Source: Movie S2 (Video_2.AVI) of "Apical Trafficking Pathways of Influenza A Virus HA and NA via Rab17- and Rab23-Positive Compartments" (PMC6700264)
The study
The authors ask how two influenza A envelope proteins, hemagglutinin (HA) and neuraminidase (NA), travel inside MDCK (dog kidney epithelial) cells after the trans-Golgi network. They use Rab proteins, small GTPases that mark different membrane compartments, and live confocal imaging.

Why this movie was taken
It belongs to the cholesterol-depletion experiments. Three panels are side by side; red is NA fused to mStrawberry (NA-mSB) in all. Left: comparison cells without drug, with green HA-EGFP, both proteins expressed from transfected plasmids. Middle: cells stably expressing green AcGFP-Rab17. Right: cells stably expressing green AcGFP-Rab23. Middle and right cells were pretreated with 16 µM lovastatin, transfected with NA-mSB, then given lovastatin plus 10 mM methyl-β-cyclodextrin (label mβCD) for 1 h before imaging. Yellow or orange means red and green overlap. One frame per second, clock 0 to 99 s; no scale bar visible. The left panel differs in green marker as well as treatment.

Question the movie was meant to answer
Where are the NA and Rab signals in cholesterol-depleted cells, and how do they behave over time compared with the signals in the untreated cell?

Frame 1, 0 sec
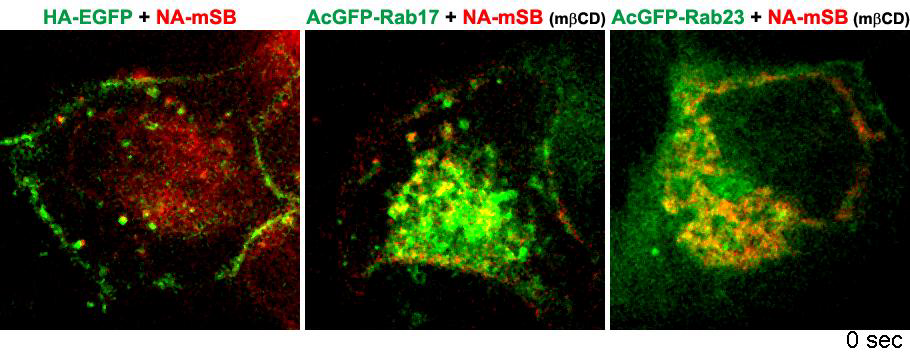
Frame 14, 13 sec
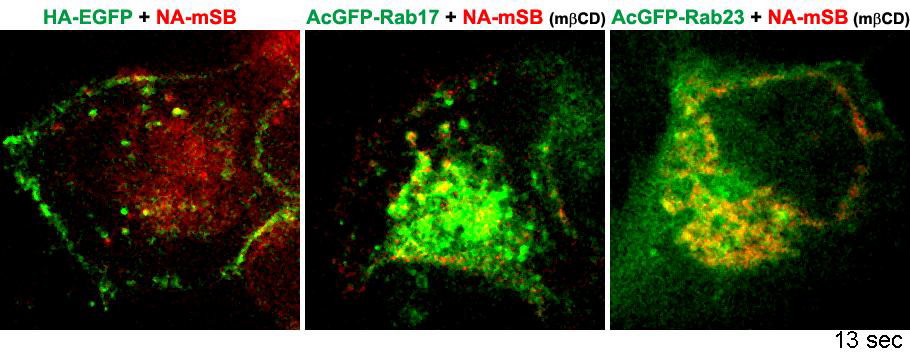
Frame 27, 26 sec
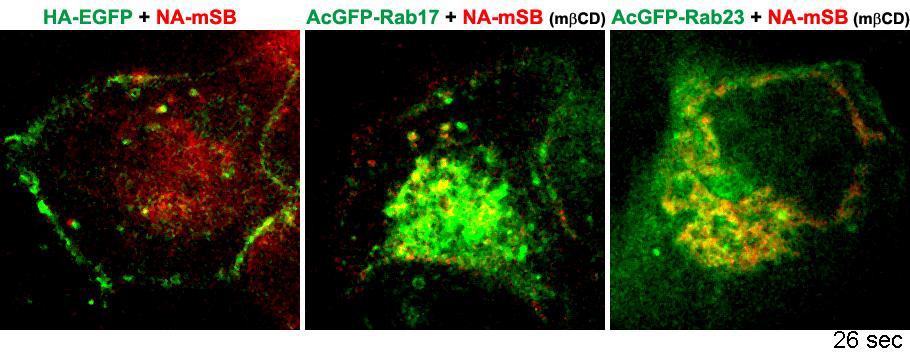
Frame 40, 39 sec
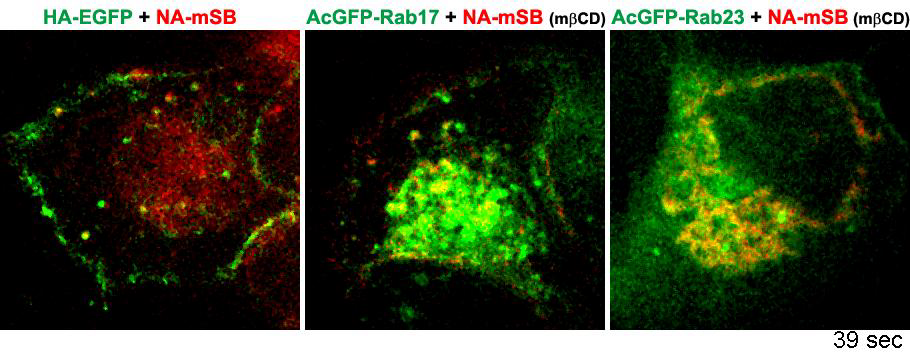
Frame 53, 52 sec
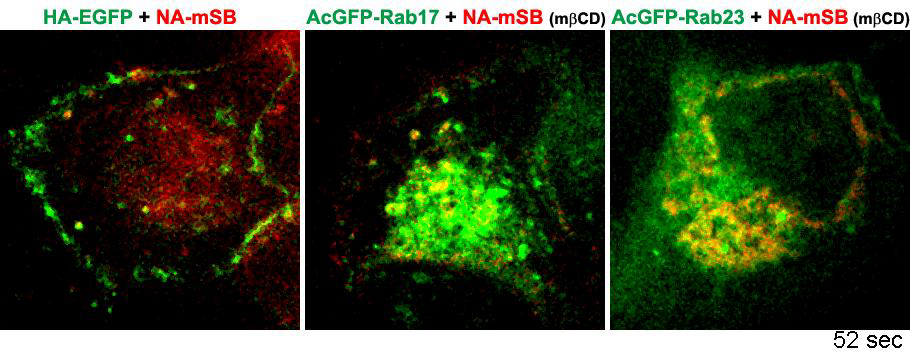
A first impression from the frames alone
A long-lived NA-rich spot stays nearly in place while HA carriers come and go beside it. Frames: an NA-dominant, HA-poor spot is visible in almost every sampled frame from the start to about 77 s and shifts only slightly. HA-bearing puncta sit beside it at about 12-33 s, touch or pass it near 54 s, and HA appears on or with it at about 67-71 s. The notes treated these as separate passing contacts. Inference: one fixed compartment could be a sorting or recycling endosome, or a tethered carrier, visited repeatedly by HA carriers. HA and NA would then not always travel as one mixed cargo. Continuity of identity between frames is not proven.

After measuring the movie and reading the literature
One slow NA-rich spot near passing HA carriers
In one untreated cell a spot rich in the flu protein NA stays nearly in place for 77 frames while vesicles carrying HA pass close by, but the three close overlaps are not clearly more than local crowding would give, and none is followed by a lasting rise in the spot's HA.

Influenza's envelope proteins HA and NA are thought to travel from the Golgi to the surface together. The first reader saw, in the untreated cell, an NA-rich, HA-poor spot that stayed put while HA carriers came and went, and proposed a fixed sorting station. No marker, z-stack or simultaneous two-colour image exists for this cell, so what the spot is, whether vesicles truly touch it and whether cargo moves are all untested.

The spot itself is there: one spot, one cell, 77 of 77 frames, drifting about 11 pixels. Chance linking does not do this; scrambled data never linked beyond three frames. Identity is least sure at frames 10-18. It holds some HA. It is not singular: of four long-lived slow spots in this cell's interior, three are NA-dominant.

The visits are less clear. HA vesicles are common in this strip. Bright HA lay 5-15 pixels away in 21 frames, against an average of 23 at other places there. Within 5 pixels it was 10 frames, in three events, against 3; 9% of control places do as well. The longest nearby stay was matched by 6%. These counts lean towards the first reader but do not pass chance, and with three events the test is weak.

After the three overlaps, HA on the spot went from 56 to 64, 67 to 38 and 38 to 46: none a clear lasting gain. The brightest episode, frames 69-73, raises red as well as green, as a mixed vesicle lying over the spot would. Two results go against me: HA on the spot trends upward over the movie (p=0.039), and the peak is borderline (p=0.057) once autocorrelation is allowed for. The spot then vanishes in one frame; loss of focus is enough.

The other HA/NA panel, in Movie S1, has slow spots but none as NA-rich; a copy of the spot planted there was recovered in 8 of 10 places, a half-strength copy in none.

A slow endosome or lysosome holding NA is the ordinary reading. NA's red tag is luminal and durable, HA's green tag cytosolic, and the authors already suggest that static NA may be a degradative dead-end and say that most, not all, signals carry both proteins. Transient endosome contacts are known elsewhere, as is separate sorting of two proteins bound for one membrane.

So a slow, NA-rich spot with HA vesicles nearby is confirmed once; a repeatedly visited exchange station is not supported, nor excluded.

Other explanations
1. Fixed sorting or recycling endosome repeatedly visited by HA carriers with cargo exchange (about 15%). For: 3 close overlaps, 10 frames against 3.0 expected, 37-frame nearby stay, upward HA trend (p=0.039), 69-73 peak (p=0.057). Against: every contact measure is within the 5% limit of control places or worse, 0 of 3 clear lasting gains, red rises with green. Only three events, so low power.
2. Tethered or paused NA-rich carrier, possibly sorted apart from HA (about 15%). For: slow, then gone in one frame; 3 of 4 long slow spots in this cell are NA-dominant. Against: no departure track; loss of focus fits equally; S1 shows none.
3. Several NA spots in turn (about 10%). For: faint or split frames 10-18. Against: null chains at most 3 frames.
4. Imaging or display artefact (about 5%). Sequential channels split colours on moving objects, but cannot keep a slow spot red; expression balance and display gain can exaggerate how HA-poor it looks, and bleed-through is poorly calibrated.

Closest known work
PMC6700264 (source, opened): static NA compartments and mostly joint HA/NA movement; does not report an HA-poor slow NA spot or contacts.
PMC10511057 (opened): recycling endosomes approach, touch and leave early endosomes without fusing; the nearest match in behaviour, but with compartment markers and non-viral cargo.
PMC9359993 (opened): kiss-and-run on sorting endosomes with cargo flow; same idea as the first reader's, genetically tested.
PMC3776795 (opened): two aquaporins bound for the same membrane leave mostly in separate carriers; precedent for incomplete co-sorting.
PMC13408501, PMC11567898 (search openings only): post-Golgi cargo passing through recycling endosomes.
Left as new: only that this viral pair shows one such slow NA-rich spot with HA vesicles nearby. My six searches found no paper on that.

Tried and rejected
First encounter test counted the spot's own weak green as contact (57/77 frames within 5 px); replaced by bright peaks. First carrier track was lost at frame 11; a looser one jumps around frames 11-25 and after 36, so co-motion is only suggestive. Long red chains in a check include panel edges, haze and noise; replaced by the interior scan in a check. Pooled red fraction is higher in S2 (36% of peaks above 0.7) than in S1 (10%); this runs against my ordinary reading, but mixes haze, noise and exposure, so it is reported and not relied on. The frame-shuffle p=0.001 for the HA peak was replaced by an autocorrelated null (p=0.057). The earlier speed comparison (net drift against carrier mean velocity) was withdrawn as unlike quantities. Bleaching as the cause of disappearance is rejected because the drop takes one frame.

